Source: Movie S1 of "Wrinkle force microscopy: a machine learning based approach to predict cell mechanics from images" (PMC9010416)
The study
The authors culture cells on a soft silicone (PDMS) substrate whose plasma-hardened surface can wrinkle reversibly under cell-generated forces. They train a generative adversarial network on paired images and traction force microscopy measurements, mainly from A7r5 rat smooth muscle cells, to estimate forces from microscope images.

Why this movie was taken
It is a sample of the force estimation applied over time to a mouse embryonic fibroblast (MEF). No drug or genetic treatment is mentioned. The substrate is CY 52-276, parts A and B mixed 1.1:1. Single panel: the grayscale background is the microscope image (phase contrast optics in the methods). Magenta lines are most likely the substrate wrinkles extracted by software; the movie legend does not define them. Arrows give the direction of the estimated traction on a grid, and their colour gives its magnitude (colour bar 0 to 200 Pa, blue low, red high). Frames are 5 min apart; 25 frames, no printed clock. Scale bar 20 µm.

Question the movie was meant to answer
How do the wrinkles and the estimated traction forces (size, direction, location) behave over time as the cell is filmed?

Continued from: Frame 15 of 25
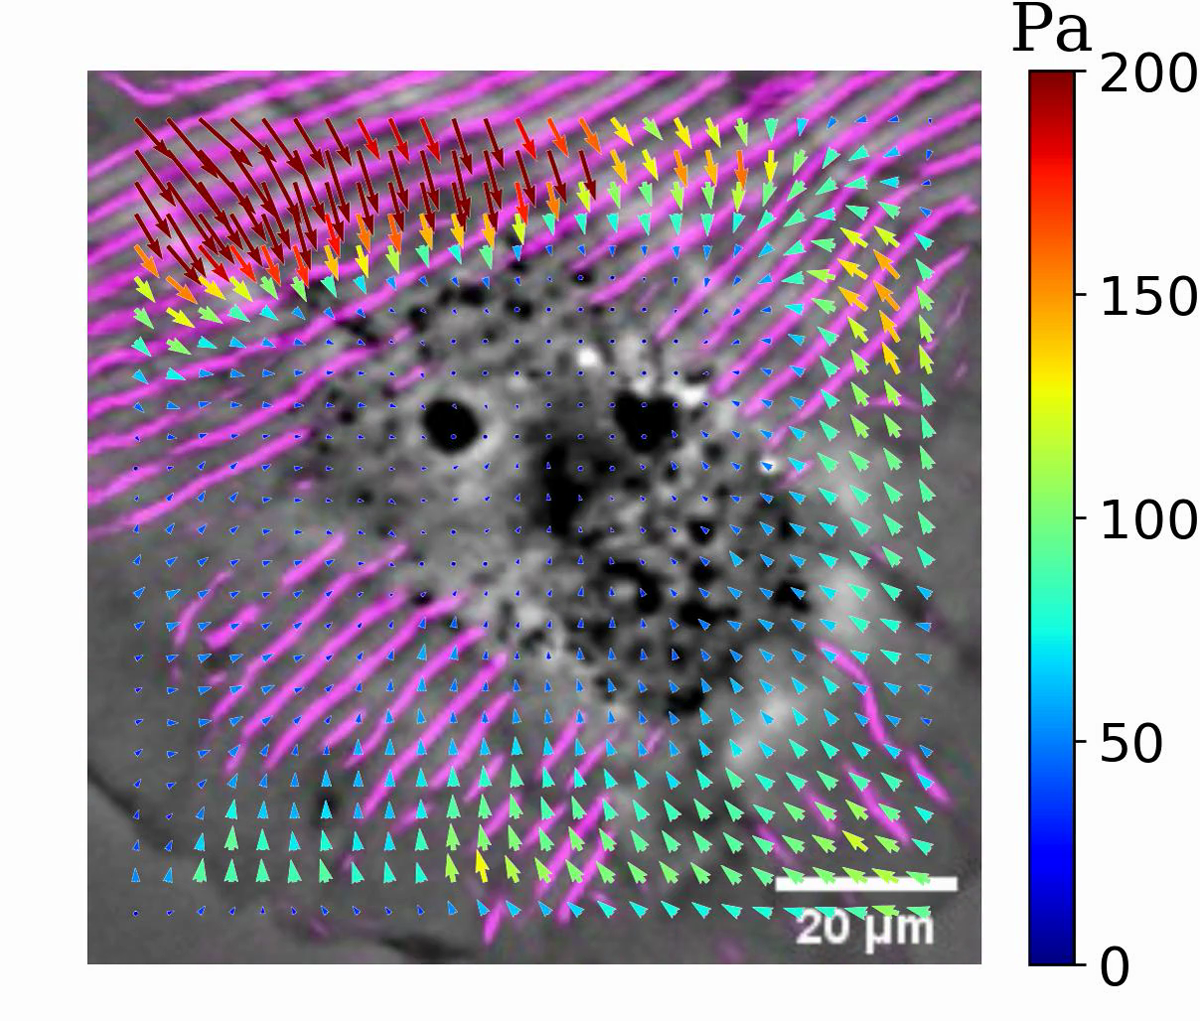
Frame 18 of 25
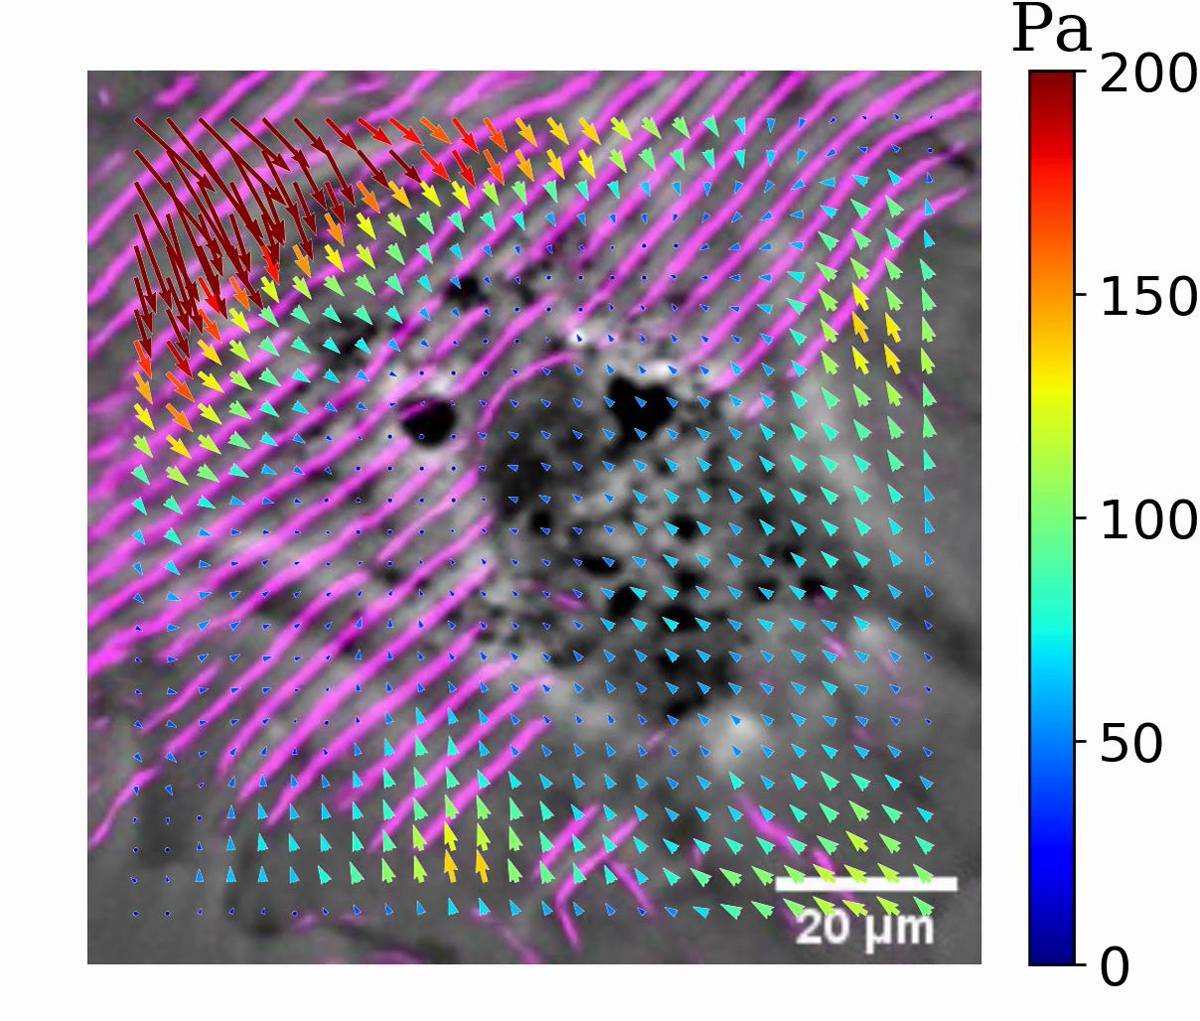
The fibroblast gathers its spreading contraction onto one diagonal axis, and in the last five minutes it re-engages the upper part of the flank where it lost its main anchor. Traction there climbs from about 80–150 Pa to between 150 Pa and the 200 Pa ceiling, while the middle of the upper margin eases from saturation to about 150–180 Pa. A weaker pull lower on that flank, near 100 Pa, had appeared and faded first. Adhesions at the corner probably take over load along realigned stress fibres.

The opposite flank dips to about 100–110 Pa, then recovers to 130–140 Pa. It pulls roughly against the corner, with about 50–70 Pa now extending under the cell body. Between them, two separate fold sets lengthen and merge into steeper, nearly parallel folds crossing beneath the cell, as expected for compression along this axis. Several stop at, or bend around, a smooth, rounded central zone, perhaps the nucleus locally stiffening the cell, although thick cytoplasm could hide folds there.

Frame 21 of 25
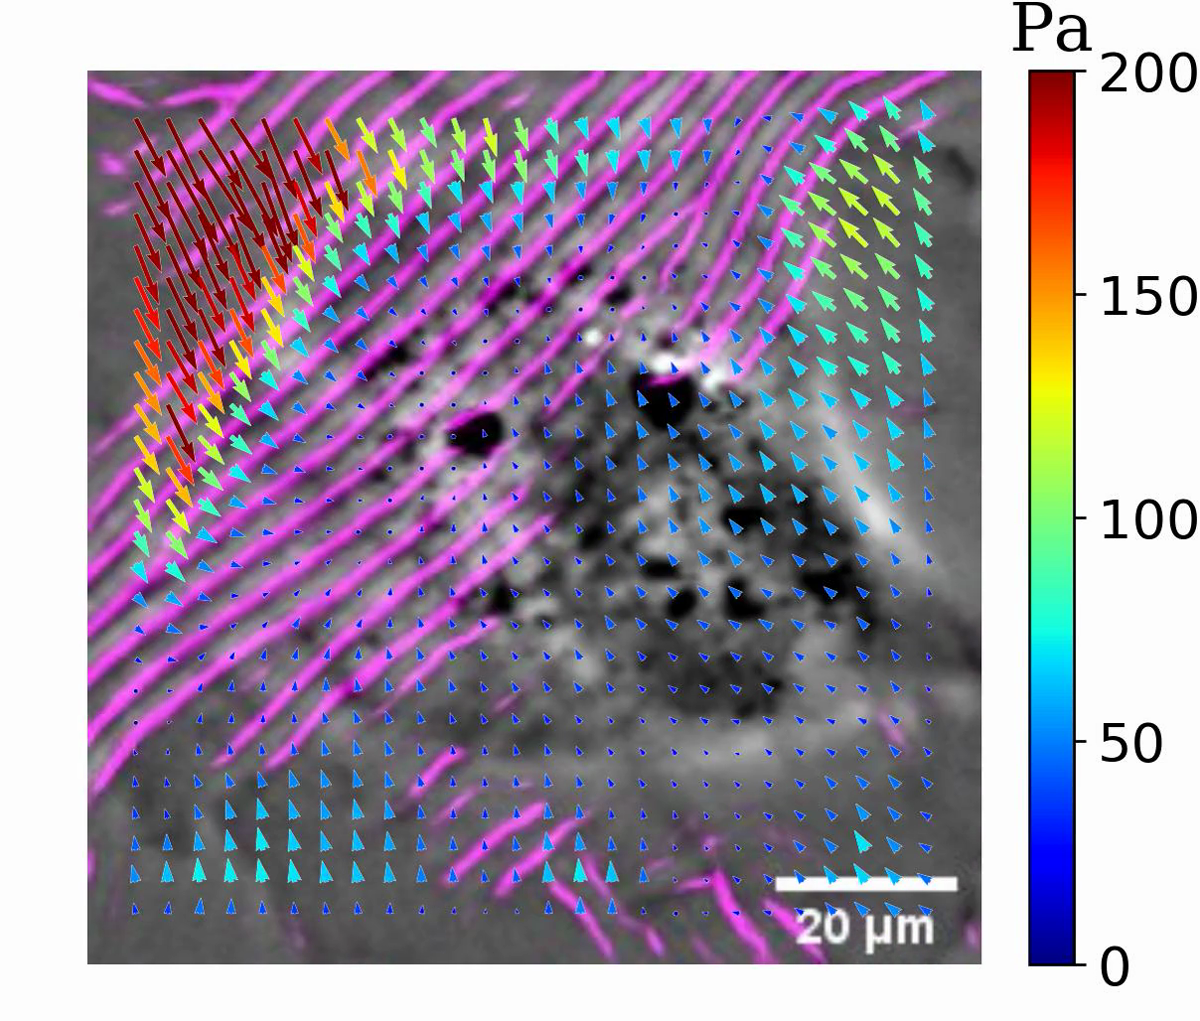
The fibroblast is concentrating its pull on one strong anchor and letting its lower margin go, so the diagonal axis persists but becomes lopsided. The corner stays at the 200 Pa ceiling, and near-saturated traction now extends farther down the former anchor flank. The middle of the upper margin, after a brief surge, falls to about 80–120 Pa. Lower-margin traction first spreads to about 100–120 Pa, then drops to 50–70 Pa as the folds there shorten, probably because adhesions release. The opposite flank dips and recovers to about 110–125 Pa, now turned more toward the corner, and nearby folds steepen.

The cell body becomes more angular, with straight, bright borders along the opposite flank and lower side, perhaps tensed or retracting edges. The inclusion nearer the corner moves about 5 µm toward the opposite flank, perhaps as cytoplasm is drawn inward. The smooth central zone loses its outline among granules and folds no longer bend around it, weakening my suggestion that it was the nucleus.

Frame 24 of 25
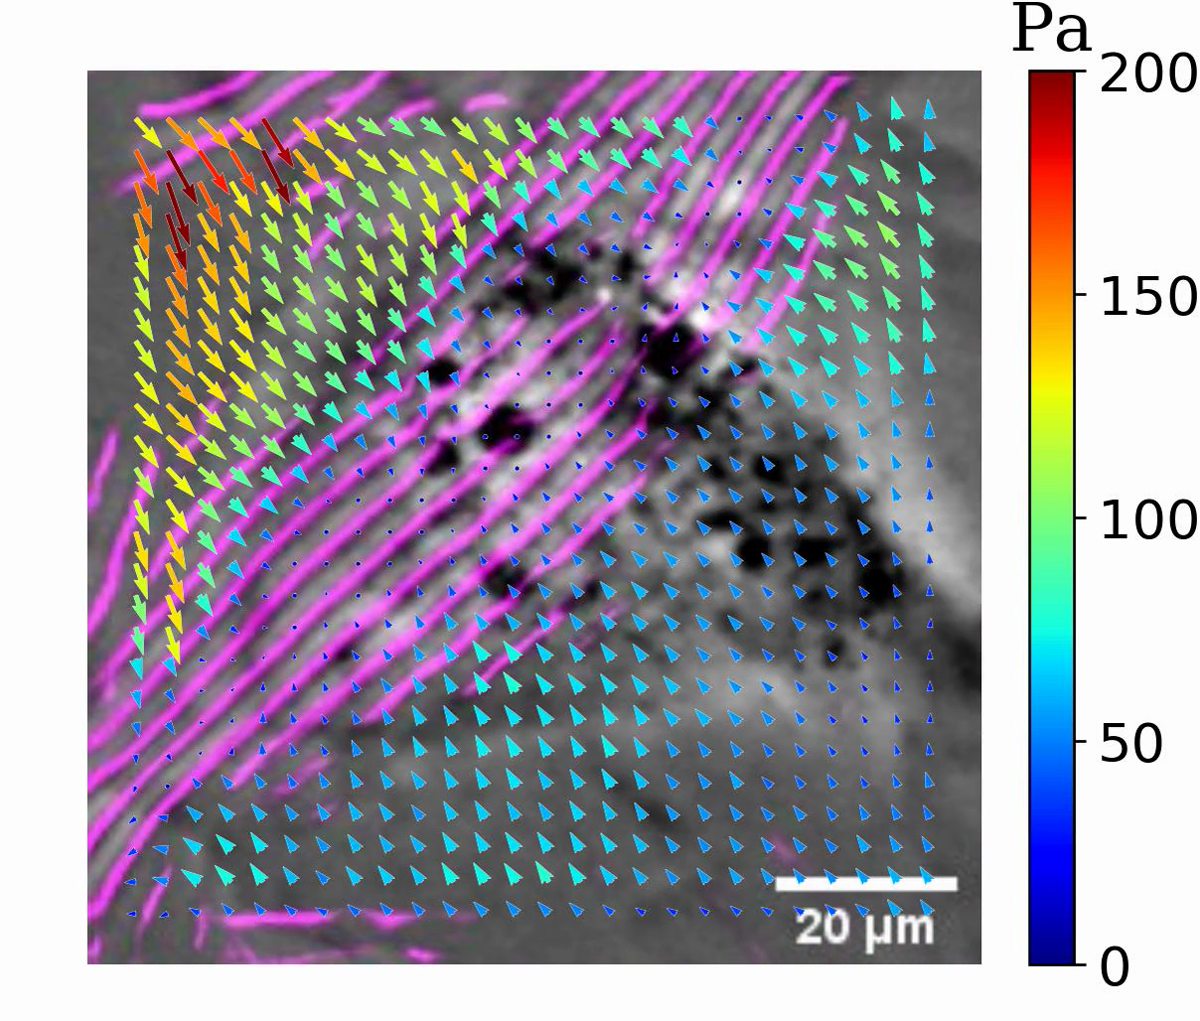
The fibroblast eases its dominant anchor and spreads the pull along that side. The corner stays at the 200 Pa ceiling for ten more minutes, over a shrinking area, then mostly falls to about 120–160 Pa. Folds there thin out and largely disappear, while traction of roughly 90–140 Pa extends toward the cell and farther down the former anchor flank. The fold bundle's outer edge retreats toward the cell, so peripheral adhesions probably release or slide inward and others take the load.

Lower-margin traction surges to about 120 Pa, then eases to 60–80 Pa but reaches farther under the cell, so the letting-go I described was temporary. The opposite flank slips to about 90 Pa and recovers only to about 90–100 Pa. Between these pulls, folds lengthen beneath the cell body, showing that compression along the diagonal persists.

Granules gather along an arc facing the cleared corner and along the opposite flank, while the lower border loses its bright edge, perhaps as the body thins there. The inclusion nearer the opposite flank shifts about 5 µm toward the upper margin.

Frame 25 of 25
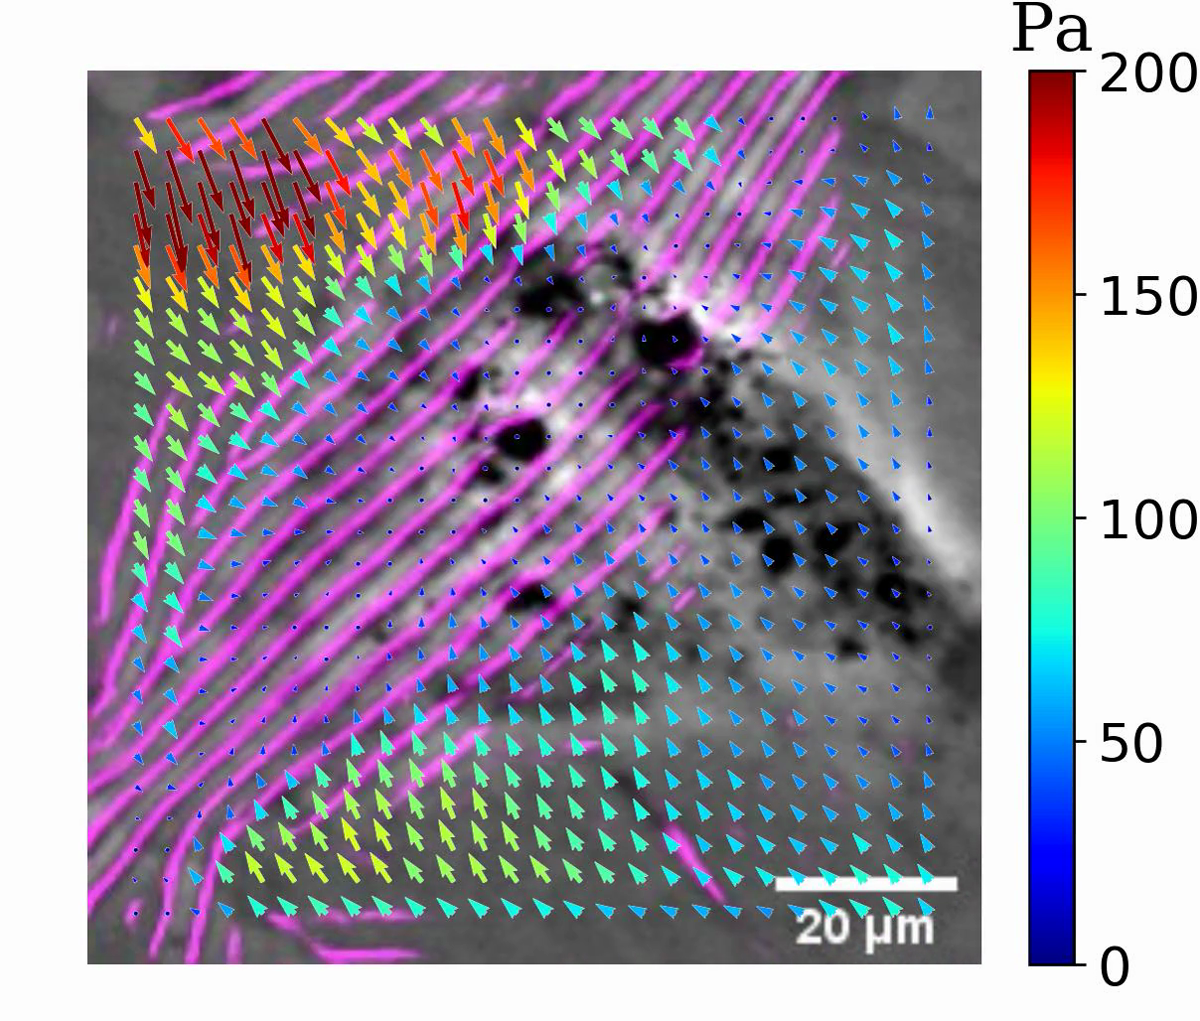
The fibroblast appears to reload its corner anchor and changes what it pulls against, so the easing I described may have been only a pause. Within five minutes, estimated traction there climbs from mostly 120–160 Pa to a patch at the 200 Pa ceiling, and the middle of the upper margin rises from about 100–130 to 140–180 Pa as folds return there. The corner itself gains no new folds, so its reload rests on the estimate alone. Farther down the former anchor flank traction falls from about 120–140 to 90–115 Pa, so load is gathering again toward the corner and upper margin.

The lower margin strengthens from about 60–80 to 100–125 Pa, while the upper part of the opposite flank drops from about 90–100 to 65–80 Pa. Corner traction turns more toward the lower margin, as expected if tension now runs between them, probably through adhesion turnover and redirected stress fibres. Folds beneath the cell persist, showing continued compression.

The movie ends without a steady state: contraction persists while its anchors repeatedly engage and release.

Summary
A fibroblast pulls on its substrate, typically through myosin-driven actin tension passed across adhesions. Here the stiff skin buckles under compression, so wrinkles report that pull; the molecules themselves are unseen. At 0 min the cell pulled mainly on one heavily wrinkled flank, at an estimated 80–100 Pa. Until 25 min it mostly shifted load among sites. By 35 min it pulled harder, briefly reaching about 150 Pa at the main anchor, with a counter-pull on the opposite flank. By 45 min that counter-pull had moved to the upper end. By 55 min the upper end and the anchor had both climbed to the 200 Pa ceiling; within five more minutes the anchor lost its folds, yet its lamella stayed spread and its edge moved outward. The upper margin kept pulling, saturating the scale over a broad stretch by 70 min. From 85 min the cell worked along a new diagonal, pulling on the corner beside its former anchor. That corner eased at 115 min and, by the estimate, reloaded at 120 min, so contraction outlasted its individual anchors.

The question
The movie answers this partly. Estimated peak traction at least doubles, from about 100 Pa (frame 1) to the 200 Pa ceiling (reached from frame 12 on). The strongest pull moves from one flank (frames 1, 8) to the upper margin (frame 13), then to the corner (frames 21, 25). Strong traction mostly points inward, crossing or bordering the folds, and folds and forces often appear or vanish together within five minutes, though not at the corner in frame 25, where traction returns without folds. Long folds beneath the cell body carry little traction, so fold density is not local force. Saturation hides true maxima, and the cropped field prevents a full force balance. Traction is inferred from the images, so its agreement with wrinkles is not independent validation. In early frames part of it falls on bare substrate beyond the cell edge, and another movie of this study assigns about 35–45 Pa to bare substrate, so weak values mean little.

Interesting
First, the main anchor pulled hardest just before it lost tension (frames 11–13), and its edge then moved outward by about 6–8 µm instead of retracting. That argues against simple detachment of peripheral adhesions and favours stress-fibre failure or local myosin shutdown, with the substrate unfolding. In other work, force rises just before a stress fibre gives way and then drops [PMC3749209]. Traction can also rise just before an adhesion slides and disassembles [PMC11217342], so inner adhesions remain possible. Confidence in the sequence is fairly high; in the cause, low. Imaging paxillin and actin every few seconds, with laser cutting of stress fibres, would separate these.

Second, the dominant folds changed direction by roughly a right angle (frames 1 and 25), implying that the main contraction axis also changed. On the former anchor flank this was a replacement and not a gradual rotation: the old set was gone by frame 13 and a crossing set was established by frame 15. The cell may be repolarizing, or a neighbour outside the field may contribute. Confidence is high for the folds, low for the cause. Wide-field imaging of isolated cells with labelled actin and a polarity marker would test this.

Third, the cell body gained a strong phase halo from frame 9, nearly complete around the anchor's loss (frame 13), lost most of it by frame 15 as the pull spread, and later became more angular (frame 21). Tension may regulate cell height. Confidence is moderate to low, because focus matters. Confocal height measurements during mild myosin inhibition would test it.

